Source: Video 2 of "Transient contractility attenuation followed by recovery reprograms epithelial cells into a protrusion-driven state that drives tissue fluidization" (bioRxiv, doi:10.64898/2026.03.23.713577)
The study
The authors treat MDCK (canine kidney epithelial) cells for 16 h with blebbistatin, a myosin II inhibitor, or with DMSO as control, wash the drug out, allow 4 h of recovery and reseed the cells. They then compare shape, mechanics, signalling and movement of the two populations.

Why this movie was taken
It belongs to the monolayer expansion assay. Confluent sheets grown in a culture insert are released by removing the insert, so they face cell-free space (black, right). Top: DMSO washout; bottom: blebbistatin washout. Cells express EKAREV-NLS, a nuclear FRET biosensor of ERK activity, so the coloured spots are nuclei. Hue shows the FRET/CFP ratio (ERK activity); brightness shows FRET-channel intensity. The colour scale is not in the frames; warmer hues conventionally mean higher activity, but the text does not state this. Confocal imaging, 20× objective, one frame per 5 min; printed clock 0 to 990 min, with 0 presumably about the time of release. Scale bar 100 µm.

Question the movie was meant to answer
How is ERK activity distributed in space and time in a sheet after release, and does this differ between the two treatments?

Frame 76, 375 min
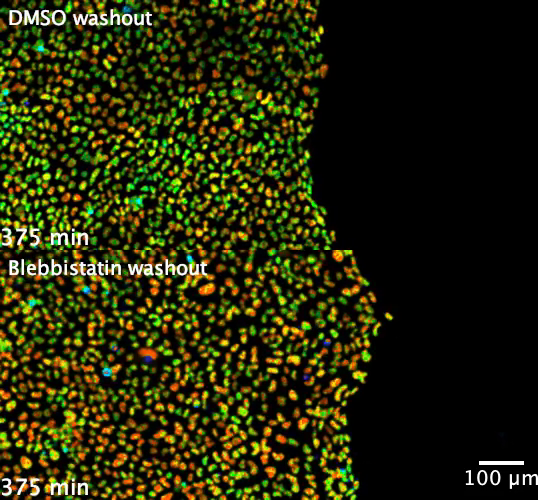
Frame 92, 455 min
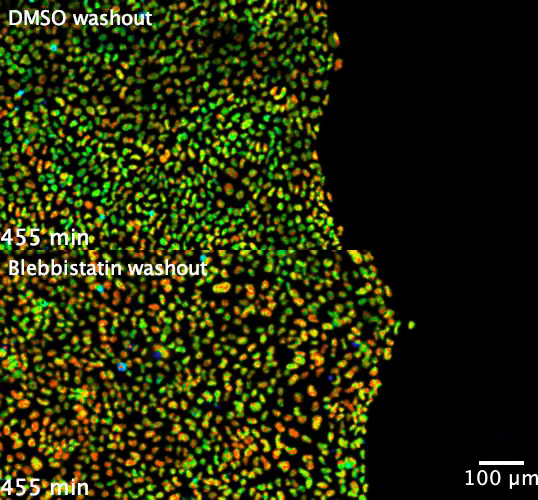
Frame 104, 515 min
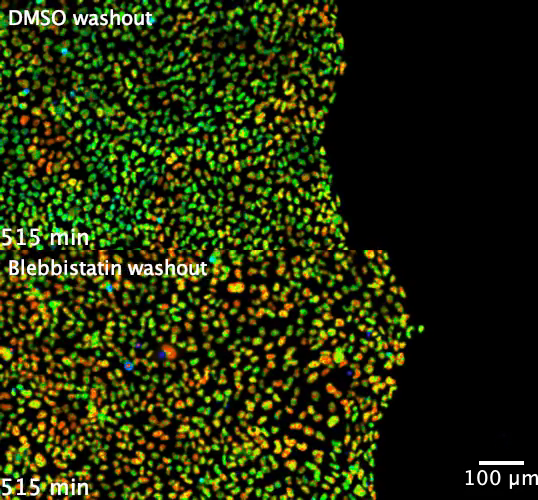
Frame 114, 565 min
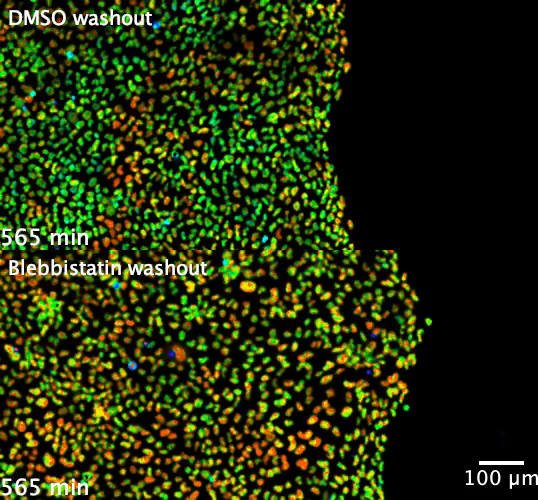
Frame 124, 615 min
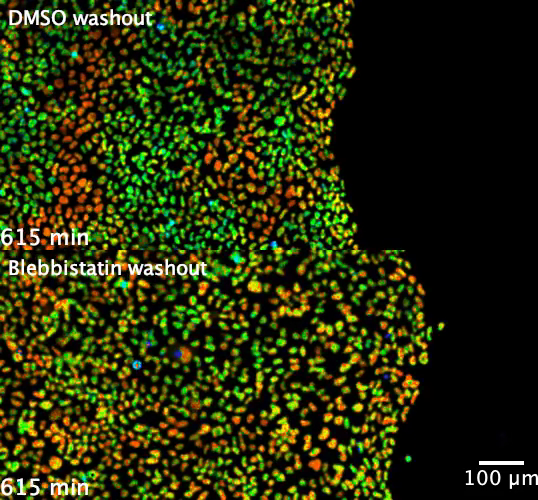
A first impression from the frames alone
Compact ERK waves appear only after the control tissue has fallen to a quiet baseline, about 8 h after release. Seen: control ERK is high, drops, recovers, drifts low from about 310 min, and discernible crests run inward only from about 480 min, through mostly low tissue. The washout sheet never becomes uniformly low after its first front and never develops a clear wave train. Inference: the tissue may need to be rested to be excitable. A partly active sheet would keep feedback inhibitors engaged and so would be unable to carry discrete pulses. Loss of waves would then reflect a shifted operating point, not broken cell-cell relay.

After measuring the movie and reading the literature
Low ERK alone does not start waves
In the one control sheet filmed, strong inward-travelling waves of ERK signalling grow up about 8 hours after release, after ERK has already fallen, but in the one drug-washout sheet small patches at the same ERK level do not gain such waves, so a quiet baseline does not by itself explain which tissue gets waves.

The decisive experiment, lowering ERK in a releasing washout sheet without blocking the relay, is not in these movies, so cause is untested. What follows rests on one control field and one washout field.

After a confined MDCK sheet is released, ERK activity sweeps backward from the free edge in waves. The first reader noted that in control these become clear only about 8 h after release, once ERK has drifted low, and proposed that tissue must be 'rested' to be excitable.

The description is largely right. Control ERK is high, dips at 30 min, recovers by 100 min, and declines from about 200 min. Bold crests run inward from about 430-480 min at about 3 um/min with a period near 2 h, and coherent amplitude rises from about 0.03 to 0.08-0.10. The washout sheet stays higher and shows no bold train. Colour saturation does not explain this.

Two corrections: faint inward waves are above a shuffle null in control from about 250 min, and faint inward waves are also present in washout. Split halves support this only modestly, and not clearly in late washout. The contrast is of amplitude.

Low ERK as a sufficient switch is not supported. Control baseline drops from 0.73 to 0.52 between 240 and 440 min with no change in wave amplitude, which grows later. At matched prior ERK (0.45-0.55), control tile-windows fluctuate 0.049 before 450 min (n=16) and 0.105 after (n=91), while washout stays at 0.037-0.040 (n=35). In 1 of 4 confluent movies the contrast repeats (0.05 versus 0.03 at equal baseline); the other three are uninformative.

Evidence the other way: within single time windows, lower ERK goes weakly with larger fluctuations in 15 of 16 windows, Video 4 control shows the same trend, and CK-666 washout is most coherent when lowest. Low ERK may be permissive.

In control, inward velocity waves precede the strong ERK waves, grow smoothly, and lock to ERK at r=0.93. I infer a mechanochemical oscillation that builds over hours, as the authors propose in general; no force was measured here. Fresh serum medium at release is an untested clock.

The paper plots the delayed onset (Fig 3E) but starts its traces near 475 min and, in passages read, does not discuss it. Figs 5, 6 and S1-S6 were not opened. A review already states that propagation needs low-ERK neighbours (PMC9573968), and an MDCK knockout study shows low basal ERK with waves kept or lost (PMC8548211). What remains new is small.

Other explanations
1. First reader's model. Low ERK as sufficient switch, with washout loss only a shifted operating point: about 10%. Low ERK as one permissive factor: about 35%. For: order in time in 1 of 1 control field; weak negative rho in 15 of 16 windows; published claim that neighbours must be low; Video 7 washout, coherence 0.022, 0.031, 0.009 at mean score 0.546, 0.487, 0.602. Against: matched tiles in Video 2 and Video 4 (control SD 0.056/0.052/0.050, n=117/472/377; washout 0.031/0.031/0.028, n=103/394/375, at prior 0.3-0.4/0.4-0.5/0.5-0.6; coherent part 0.026-0.038 vs 0.012-0.017); the lag between fall and growth. Slow feedback inhibitors outlasting the fall would rescue it and are not excluded.
2. EGFR-to-HGFR switch weakening ligand relay in washout, about 20%, compatible with the best explanation. For: the paper's inhibitor results (text). Against: weak inward correlation remains.
3. Time since fresh 10% serum medium, exchanged at release, as common clock: about 20%, untested.
4. Colour clipping hides waves: under 10%.
5. Crowding: count +16% control, -17% washout; not separable.
Probabilities overlap because 1 (permissive), 2, 3 and 5 can act together with the best explanation.

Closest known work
Nearest: PMC9573968 (review, passages opened): 'propagation of the ERK activity wave required that neighboring cells have low ERK activity'; activating RAF/MEK mutants give sustained ERK with small fluctuations around a raised baseline. This is the proposed interpretation, already in print. Left as new: only the matched-baseline evidence that low ERK was not sufficient in these fields, and the 8 h timing seen in Fig 3E but not discussed in what I read.
PMC8548211 (passages opened): MDCK release, waves scored at 6-9 h, serum-free; EGF-deficient cells have lower basal ERK but keep waves, quadruple-ligand knockouts have low basal ERK and lose them, so low baseline is known not to be sufficient.
PMC7395546 (passages opened): basal level and pulses separable in keratinocytes, including Basal-hi/Pulse-hi; single-cell pulses, not sheet waves.
Abstract openings only: PMC4337632, PMC12395394. Aoki 2017, Hino 2020, Aikin 2020: from memory, not opened.

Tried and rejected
Clipping as cause of absence: rejected by injection. HGFR inhibitor (Video 5) as the suggested baseline-lowering test: washout score 0.568 to 0.325 and coherence 0.012 to 0.006, no waves; but control there has none either (0.011 to 0.009) and the drug hits the relay, so it is not counted as refutation. Erlotinib (Video 6): control score 0.449 to 0.219, coherence 0.014 to 0.003; also blocks the relay, not counted. CK-666 (Video 7): control coherence 0.015, 0.017, 0.020 at score 0.70, 0.59, 0.68, although the paper reports waves there, so the measure is insensitive in small confluent fields; washout 0.022, 0.031, 0.009 at 0.546, 0.487, 0.602 goes in the first reader's favour. First velocity script failed on a library argument and was rewritten.

